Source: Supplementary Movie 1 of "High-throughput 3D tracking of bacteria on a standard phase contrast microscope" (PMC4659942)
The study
The authors develop a method to follow swimming bacteria in three dimensions with an ordinary phase contrast microscope, estimating each cell's depth by comparing its diffraction pattern with a reference library made from 1 µm silica beads.

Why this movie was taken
It is an example of the recordings used for tracking. Unlabelled E. coli (the paper's only listed E. coli strain is AW405; the caption does not name it) swim in liquid in a sealed chamber about 300 µm high. Imaging is phase contrast with a 40× objective, focused well inside the liquid, with spherical aberration added on purpose so that patterns above and below focus differ. There are no fluorescent markers; grey level is phase contrast intensity, and out-of-focus bacteria appear as diffraction patterns. Single panel, 37.5% of the full field of view, binned 5×5. It lasts 21.5 s and plays in real time (323 frames, about 15 per second). Scale bar 50 µm. Whether the background was corrected is not stated.

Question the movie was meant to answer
How do individual bacteria swimming at different depths look in such a recording, and how do their images and positions change over time?

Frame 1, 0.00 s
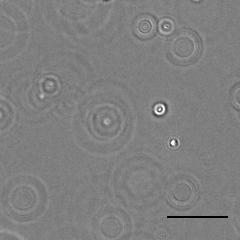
Escherichia coli cells are dispersed through a liquid layer deep enough for them to swim freely in all three dimensions. From other work, each cell is a rod about 1 µm wide and 2 µm long, driven by several flagella whose rotary motors run on proton flow across the inner membrane. When the motors turn counterclockwise, the filaments bundle and push the cell through a run. When phosphorylated CheY switches one or more motors to clockwise, the bundle loosens and the cell tumbles, reorienting before its next run. Runs typically last about a second at 20–30 µm/s, so this recording could capture many run–tumble cycles and test whether depth can be followed along with lateral position.

At this moment the population is sparse, with well over a dozen cells spread over different depths. Two cells right of centre lie near focus, giving compact, high-contrast images, while others cast faint rings up to about 50 µm across; those rings are diffraction, not cell size. Bright-centred and hollow ring patterns probably mark opposite sides of focus. Some rings are stronger on one side, perhaps because the rod is tilted. Neighbours whose rings overlap may be well separated in depth. A single frame cannot show which cells are swimming.

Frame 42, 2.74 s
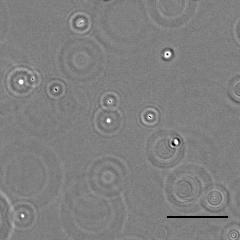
The population is mixed: many cells swim, while a few barely move. The compact cell right of centre travels almost straight for about 85 µm at roughly 30 µm/s laterally, and its rings widen steadily as it leaves focus. This suggests a sustained run, its flagellar bundle staying intact, with part of the motion in depth. Another cell passes through focus, its pattern switching from dark-rimmed to bright-haloed, then turns about 80° sideways at around 1.8 s, dipping only briefly in speed before continuing at about 40 µm/s. That fits a tumble, probably from a brief clockwise motor switch, though the bundle is invisible.

The near-focus cell below shifts only about 3 µm while its image flickers, as expected for a non-motile rod drifting and rotating by Brownian motion. The central cell also stays put laterally; its brightening core suggests slow movement in depth. Its 50 µm rings at the start were probably partly those of a second, overlapping cell that swam away.

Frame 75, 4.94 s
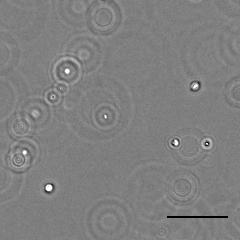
Single cells are now passing through focus under power, and one nearly reverses course. The cell that had wide rings left of centre in the lower half runs about 50 µm across the chamber at roughly 22 µm/s, its pattern contracting to a compact, bright-cored image, so its bundle is also carrying it through depth toward focus. Its path bends only gently; rotational Brownian motion is a likely cause.

The cell just right of centre runs at 30–40 µm/s until about 4.2 s, slows to roughly half that, then heads back about 150° from its original course by 4.9 s. That fits a tumble, probably CheY-P-driven, although two successive smaller turns would look similar and part of the slowing could be motion in depth.

The near-focus stationary cell has still moved only about 1 µm, and a hollow-ringed cell below it also holds position. Stationary neighbours at different depths argue against bulk flow, supporting self-propulsion for the swimmers.

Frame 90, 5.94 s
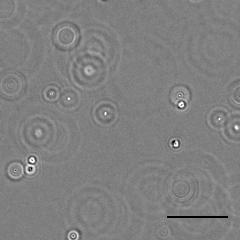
Most swimmers spend this second in sustained runs whose three-dimensional headings differ from cell to cell, as expected when each cell switches its own motors. The wide-ringed cell right of centre covers about 42 µm laterally, its rings tightening around an emerging core as it nears focus; an intact flagellar bundle is the likely drive. A nearby swimmer heads the other way in depth, moving about 23 µm while its rings widen.

Between these runs, the compact cell in the upper right slows slightly at about 5.3–5.5 s, then speeds up on a heading turned roughly 70°. A brief tumble is probable, but partial bundle loosening or motion in depth could contribute.

At lower left, two cells approach from opposite directions, both close to focus by 5.7 s and about 5 µm apart. They appear to pass rather than rebound, although their identities are uncertain there. The stationary near-focus cell still barely moves, again arguing against flow.

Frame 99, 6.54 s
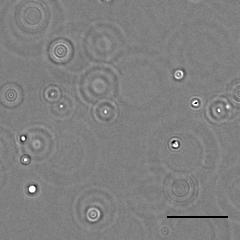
Most swimmers stay in runs, but one completes a probable tumble. The compact cell right of centre arrives at about 30 µm/s, nearly stops for about 0.2 s around 6.0–6.1 s, then leaves at about 30 µm/s on a heading turned by roughly 150–160°. Its image stays compact throughout, so a hidden excursion in depth is an unlikely cause. Its motors probably switched clockwise, broke up the bundle, then returned to counterclockwise and rebuilt it.

Two others slow laterally by about 6.4 s: the cell beside it and the former wide-ringed cell at lower left, both after their patterns contracted toward focus. Either could be starting a tumble or steepening in depth.

The lower-left pair separates in opposite directions at about 30 µm/s each, which fits passing but does not settle their identities. At the right edge, two cells come within about 5 µm laterally near 6.3 s and continue without clear deflection, probably at different depths. The bottom swimmer runs nearly straight at about 40 µm/s, showing how speeds differ among cells, while the non-motile cell stays put.

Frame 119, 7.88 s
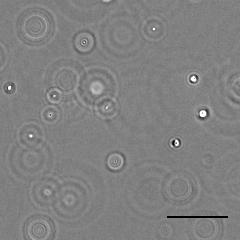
The cells keep changing course on their own schedules. The compact cell that had just reversed runs at about 40 µm/s toward the right edge until 7.0 s, slows, then leaves on a heading turned by roughly 110°, fitting a CheY-P-driven tumble. The bottom swimmer turns more mildly: between about 7.0 and 7.4 s it drops from about 40 to 29 µm/s, bends some 45°, then recovers. Perhaps only some motors switched, leaving its bundle partly intact.

The two cells that had slowed laterally both recover. The upper-right one holds about 20 µm/s until 6.7 s, then speeds up to about 40 µm/s while curving gently past focus; rotational Brownian motion could account for the curve. The lower-left one moves little until about 6.8 s while crossing focus, then reaches about 22 µm/s, so a tumble remains possible. A third cell, nearest the right edge, does the opposite: from about 6.5 s it creeps sideways at only about 10 µm/s, after running at about 35 µm/s, while its rings collapse into focus, favouring a steep run in depth.

The stationary near-focus and hollow-ringed cells have not travelled.

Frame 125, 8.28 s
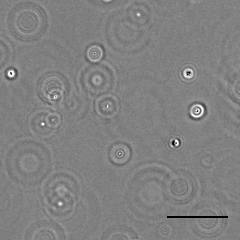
Over these 0.4 s the swimmers mostly hold their headings, with no clear tumble; from other work, runs last about a second, so this is expected. The upper-right swimmer moves almost straight at a steady 43 µm/s or so with little change in its rings, so its bundle is probably intact and driving it mainly sideways.

Depth motion dominates elsewhere. Two cells right of centre creep sideways at only 13–15 µm/s while their compact images open into dark-centred rings, which favours steep runs out of focus over pausing. The cell near the left edge crosses focus at about 29 µm/s. Three hollow-ringed cells, by contrast, spread their rings as they retreat.

At lower left, two cells pass about 10 µm apart laterally at roughly 36 and 25 µm/s. Neither visibly deflects, and their unequal blur suggests different depths, so contact is unlikely. The stationary near-focus cell stays put.

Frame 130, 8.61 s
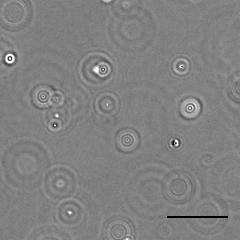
The swimmers are mostly mid-run, still with no clear tumble. The compact cell upper left of centre speeds up from about 30 to 50 µm/s laterally without turning sharply. Its bundle may be tightening after a partial loosening, but a run levelling out from a steeper depth angle would look the same. It passes about 6 µm from a bright-cored cell going the other way at about 24 µm/s. Neither deflects, and their dissimilar patterns suggest different depths, so they probably did not touch.

At left, one cell's lateral speed falls from nearly 50 to about 25 µm/s with little change of heading, which could begin a tumble or a steeper run. Its neighbour creeps sideways at about 12 µm/s while its rings collapse to a dark-cored compact image, favouring a climb or descent toward focus. The two dark-centred cells right of centre keep opening their rings, supporting the earlier reading of runs out of focus. The near-focus non-motile cell stays put.

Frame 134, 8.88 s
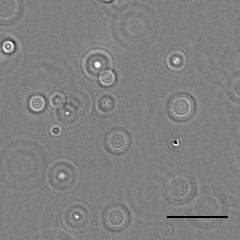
One cell now makes a probable tumble, while most others stay in runs. The central dark-centred cell slows from nearly 40 to about 15 µm/s laterally at 8.6–8.7 s, then leaves at over 40 µm/s on a heading turned by roughly 120°. Its rings barely widen across the turn, so motion in depth explains little of the slowing; clockwise motor switching and a loosened bundle are likely.

The compact cell upper left of centre drops from nearly 50 to about 25 µm/s laterally by 8.75 s, then starts to recover with only a slight bend. Perhaps a motor or two switched and partly loosened its bundle, although its finer rings spread, so steeper motion in depth could also slow it sideways. Its bright-cored neighbour moves on as its rings tighten, again with no sign of contact. Farther left, the dark-cored cell travels at about 25 µm/s, then halts its advance in the last frame. A tumble may be starting, but one step cannot settle it.

The bottom swimmer runs straight at about 41 µm/s as its rings contract toward focus. The non-motile cell still only flickers in place.

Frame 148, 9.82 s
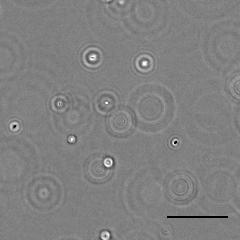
At least one swimmer turns again, while most others stay in runs. The central dark-centred cell, which had just turned sharply, slows from about 40 to 24 µm/s laterally near 9.2–9.4 s, turns about 60°, then recovers to 40–45 µm/s. That fits a second, short tumble, probably with only part of its bundle loosened, since it never stops.

The small dark-cored cell to its left resumes at about 15–20 µm/s as it crosses focus, so its halt was brief. The leftmost compact cell also crosses focus, running straight at about 28 µm/s. The bottom swimmer holds a straight course at about 48 µm/s while its rings contract.

The bright-cored cell shifts only 7 µm sideways as its rings tighten markedly, which suggests a steep run toward focus. Its former neighbour passes over a laterally stationary cell at about 40 µm/s without deflecting, consistent with different depths. The near-focus non-motile cell stays put.

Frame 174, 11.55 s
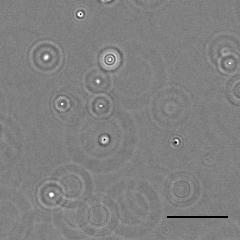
Several cells now reorient at different moments, while others hold long runs. The bright-cored upper cell levels out before reaching focus: its rings stop tightening and it runs sideways at about 30 µm/s, then near 11.2 s it slows to about 16 µm/s and turns roughly 70°. A second bright-cored cell, coming from the upper right, does cross focus: near 10.7 s it dips from about 23 to 17 µm/s laterally, turns roughly 85°, recovers, then almost stops sideways as its rings open beyond focus. Short, partial tumbles probably set both turns, and the second cell's final slowing favours a steep run over a pause. A smaller cell left of centre slows to about 11 µm/s with a change of heading by 10.4 s, then later swerves and reaches nearly 35 µm/s, fitting two separate motor-switching episodes.

By contrast, another swimmer covers about 67 µm nearly straight at 40 µm/s, crossing focus and passing a non-travelling cell undeflected; its bundle probably stayed intact throughout. The bottom swimmer loses lateral motion while its image opens into a hollow ring, suggesting a run turning into depth. The near-focus non-motile cell stays put.

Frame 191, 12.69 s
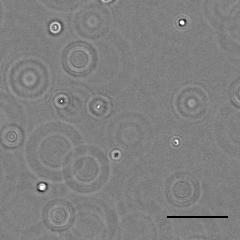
The swimmers again show both ways of changing lateral speed: reorienting and tilting in depth. A probable tumble ends in the upper-left compact cell, which creeps near focus at about 13–15 µm/s until 12.1 s, then turns roughly 70° and reaches about 40 µm/s, as expected when a loosened bundle re-forms. The upper cell now beyond focus supports the earlier steep-run reading: its rings keep opening to about 12.15 s, then hold their size as it accelerates sideways to about 40 µm/s. It levels out, probably after a small turn. At lower left, another cell moves only 10 µm sideways while its wide rings collapse to a compact image, fitting a steep run to focus.

Three others run nearly straight for about 50 µm at roughly 45 µm/s. One crosses the image of the upper hollow-ringed cell undeflected, and its bright-cored pattern suggests the opposite side of focus, so contact is unlikely. The other two also cross without deflecting. The non-motile cell stays put.

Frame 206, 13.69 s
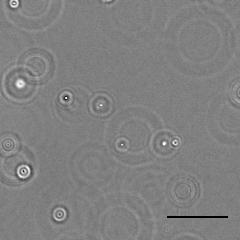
Several cells trade depth for lateral motion without losing drive. The compact cell at lower left, read earlier as running steeply to focus, now passes through it: it creeps sideways at about 10 µm/s while its solid bright spot becomes a dark-centred ring, then from about 13.2 s changes heading and averages roughly 35 µm/s. Its bundle probably kept driving through a turn toward the horizontal, though a brief tumble could also explain the slow phase. The hollow-ringed swimmer below it shifts about 7 µm one way, then doubles back at about 11 µm/s from 13.0 s while its rings shrink by half, fitting reorientation into a steep run toward focus.

Others hold runs of 35–48 µm/s. One contracts toward focus and passes about 6 µm laterally from the non-motile cell, without deflecting or displacing it. Another widens its rings as it moves deeper out of focus, crossing a slower cell's image undisturbed; their unequal patterns suggest separate depths.

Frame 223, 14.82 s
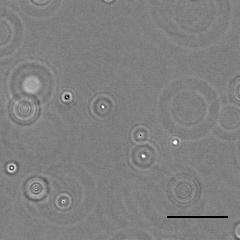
Separate swimmers now show stronger evidence of tumbling, because they slow without an obvious change in depth. The lower-left cell almost reverses at about 13.7 s, runs at about 30 µm/s as its rings open, nearly stops from about 14.3 to 14.6 s with ring size almost steady, then leaves at about 20 µm/s turned by roughly 120°. Clockwise motor switching probably loosened its bundle each time. The bright-cored cell near the centre falls from about 37 to 8 µm/s with little net ring change; it may be in a long tumble or weakly propelled.

The hollow-ringed swimmer at the bottom bears out its steep-run reading: it collapses through focus near 14.1–14.3 s and opens into a bright-cored pattern on the other side, moving only about 10 µm laterally.

At left, a hollow-ringed cell slows to about 20 µm/s and turns some 85° near 14.0 s, just as its rings overlap a bright-cored cell's image, then runs at about 44 µm/s. The two are about 13 µm apart laterally and probably on opposite sides of focus, so its own tumble is likelier than a collision. A wide-ringed cell runs about 50 µm straight, passing the non-motile cell, which stays put.

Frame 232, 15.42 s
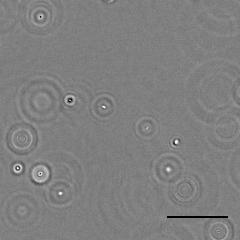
One cell gives good evidence of a tumble near the left edge. This near-focus swimmer moves at roughly 25 µm/s, stalls laterally for an instant near 15.0 s, then leaves at about 30 µm/s turned by roughly 120°. Its image stays compact, so a hidden excursion in depth is an unlikely cause; CheY-P-driven clockwise rotation probably broke up its bundle. It slows again by about 15.3 s.

The bright-cored cell near the centre goes from slow movement to about 45 µm/s laterally with only modest ring widening, on a heading turned by about 105° from its last run. That supports a tumble or other brief pause over the weak propulsion I suggested earlier. The cell just above it instead shifts only 8 µm while its rings open and its core fades, fitting a steep run out of focus.

At left, the hollow-ringed swimmer holds a straight course at about 41 µm/s, its bundle probably intact. The near-focus non-motile cell stays put, its contrast still changing as expected for Brownian rotation or small depth shifts.

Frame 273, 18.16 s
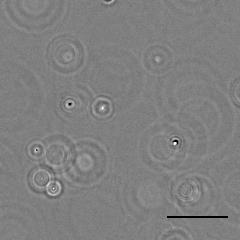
Two swimmers now reorient in ways that fit tumbles. The hollow-ringed cell at upper left slows from about 22 to 9 µm/s laterally near 17 s, with little ring change, then leaves at about 23 µm/s on a heading turned roughly 90°. Its bundle probably loosened and re-formed. At lower left, the bright-cored cell falls from about 35 to roughly 10 µm/s near 17.4–17.5 s, then reorients in two steps, moving aside before heading nearly back by 17.9 s. Because its image also contracts to a dark core, motion in depth explains some of that slowing.

The cell that stalled near the left edge creeps at about 8–15 µm/s while its rings widen steadily, so its renewed slowing was probably a steep run, not another tumble. By contrast, the bright-cored swimmer above centre curves through about 60° without stopping, perhaps by rotational Brownian motion.

At right, a swimmer crosses the non-motile cell's image at about 35 µm/s without deflecting or displacing it, its opening rings suggesting a separate depth. Overlapping lower-left patterns separate again, so lasting attachment is unlikely, though some identities are uncertain.

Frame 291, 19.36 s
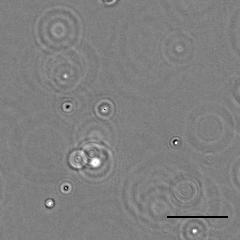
The lower-left cells stay independent, with one showing another probable tumble. The lowest one runs at about 30 µm/s until about 18.56 s, nearly stalls laterally until about 18.96 s, then leaves at about 22 µm/s on a heading turned by roughly 115°. Its image stays compact and contracts only modestly toward focus, so clockwise switching and a loosened bundle explain the stall better than a steep run, though some motion in depth is present.

Its bright-cored neighbour moves only about 8 µm sideways while its wide rings shrink and its core intensifies, which favours a steep run toward focus. The small near-focus cell speeds up from about 17 to 40 µm/s and crosses a hollow-ringed cell around 18.8–19.0 s; both continue, their unequal patterns suggesting different depths.

By contrast, two cells above this group shift under 3 µm, in opposite sideways directions. The brighter one's core flickers, as expected for Brownian rotation of a weakly motile or non-motile rod. The established non-motile cell stays put.

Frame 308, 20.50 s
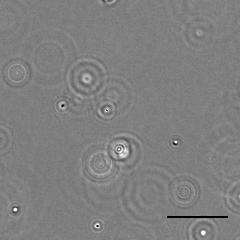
Most swimmers stay in runs, broken by brief, mild interruptions. The two lower-left near-focus cells separate. One dips from about 40 to 22–26 µm/s laterally around 19.8–20.1 s, bends some 25° and recovers. The other slows to about 10 µm/s near 19.7 s, then runs at roughly 32 µm/s. Neither shows a large depth change, so one or two motors probably switched and only partly loosened each bundle.

The hollow-ringed cell at upper left instead falls from about 47 to near 10 µm/s while its rings keep contracting, favouring a run steepening toward focus. Below, a bright-cored swimmer creeps as its core fades, fitting a steep retreat.

In the overlapping central group, a hollow-ringed cell appears to turn back as its rings widen, though overlap makes its identity uncertain.

The dark-cored slow cell shifts about 4 µm in one direction, more than Brownian motion should give, so it is probably weakly motile. The non-motile cell stays put.

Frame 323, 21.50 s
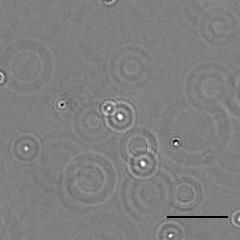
The cells end the recording in independent runs through different depths. The bright-cored upper swimmer covers about 41 µm almost straight, its rings tightening toward focus, and crosses a slow near-focus cell around 21.2 s. That cell shifts under 3 µm and the swimmer is not deflected, so they probably passed at separate depths.

The central overlap now resolves. One cell creeps about 15 µm as its rings open into a hollow pattern, while its neighbour leaves at about 20 µm/s with a sharpening bright core, which suggests opposite sides of focus. The hollow-ringed cell beside them keeps widening, fitting a steep run away. The upper-left cell collapses to a compact ring, supporting its earlier steep-run reading.

At left, a bright-cored cell slows from about 30 to under 10 µm/s with little ring change after 21.2 s; a tumble may be starting, but the movie ends first.

The dark-cored slow cell moves under 1 µm in this last second, yet it has wandered up to about 17 µm since the early frames, more than a passive rod should, so weak or intermittent propulsion stays likely. The non-motile cell stays put.

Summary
Escherichia coli swims by alternating runs and tumbles. From other work, a run is driven by a bundle of counterclockwise-turning flagella; CheY-P switches motors clockwise, loosening the bundle and reorienting the cell, with runs near 1 s, tumbles near 0.1 s and mean turns near 60° (PMC8291660). Flagella are invisible here, so motor states are inferred from cell paths.

Most cells swam independently, with lateral runs of roughly 20–50 µm/s, for example one almost straight for 85 µm by 2.74 s. Others drove steeply through depth, creeping sideways while their rings opened or collapsed, as near 8.3, 13 and 14.1–14.3 s. The best tumble candidate, at 6.0–6.1 s, stalled for about 0.2 s while its image stayed compact, then left turned about 155°. Other stalls or sharp slowings came at 8.6–8.7, 13.7, 14.3–14.6, 15.0 and 18.6–19.0 s. Milder slowing and bending, as at 7.0–7.4 and 9.2–9.4 s, may reflect partial bundle loosening. Crossing cells showed no clear deflection; one turned 85° near 14.0 s while overlapping another's image, but the two were probably far apart in depth. One passive cell ended only about 2 µm from its start, so bulk flow was negligible.

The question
The movie answers this clearly for appearance and lateral motion, but only partly for depth. Near-focus cells are compact and high contrast; out-of-focus cells become wider, fainter rings. At 7.88 s and 15.42 s, compact, bright-cored and hollow-ringed cells appear together. The same swimmer collapses from a hollow ring through focus and opens bright-cored near 14.1–14.3 s, and another goes the opposite way near 10.6 s, supporting opposite sides of focus for those patterns. The study's companion depth track of that second cell spans about 165 µm in depth. Ring size and pattern thus follow depth while the centre follows lateral position. Without the bead library, these frames alone give no depth in micrometres, no true 3D speed, and not which side is up. Overlaps, as at lower left near 18 s, leave some identities uncertain.

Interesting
First, the near-focus non-motile cell is nearly fixed: it drifts about 3 µm in the first 2.7 s, then stays within about 1–2 µm, its mean squared displacement levelling off near 2 µm². The hollow-ringed non-swimmer diffuses freely at about 0.5 µm²/s, reaching 21 µm² in 10 s. The fixed cell may be held by debris or be part of something larger; my confidence is moderate. Two other slow cells drift 12–17 µm in different directions, so they are probably weakly motile. Killed cells would give the passive baseline.

Second, many lateral speeds reach 40–50 µm/s, above the typical 20–30 µm/s, and the companion track shows mostly 30–50 µm/s in 3D. Temperature, medium or cell-to-cell proton motive force could contribute. The fast speeds are fairly certain, their cause is not. Calibrated 3D speeds at controlled temperature would help.

Third, near-complete stalls often precede large turns (105–170°), and partial slowing smaller ones (25–85°), although exceptions occur. In other work, turn angle rises with the number of filaments turning clockwise (PMC2841612). My confidence that this explains the pattern here is low: depth motion mimics slowing, and at 15 frames per second a sharp turn itself shortens the measured step. Faster 3D tracking with labelled flagella, plus a ΔcheY strain, would test this.

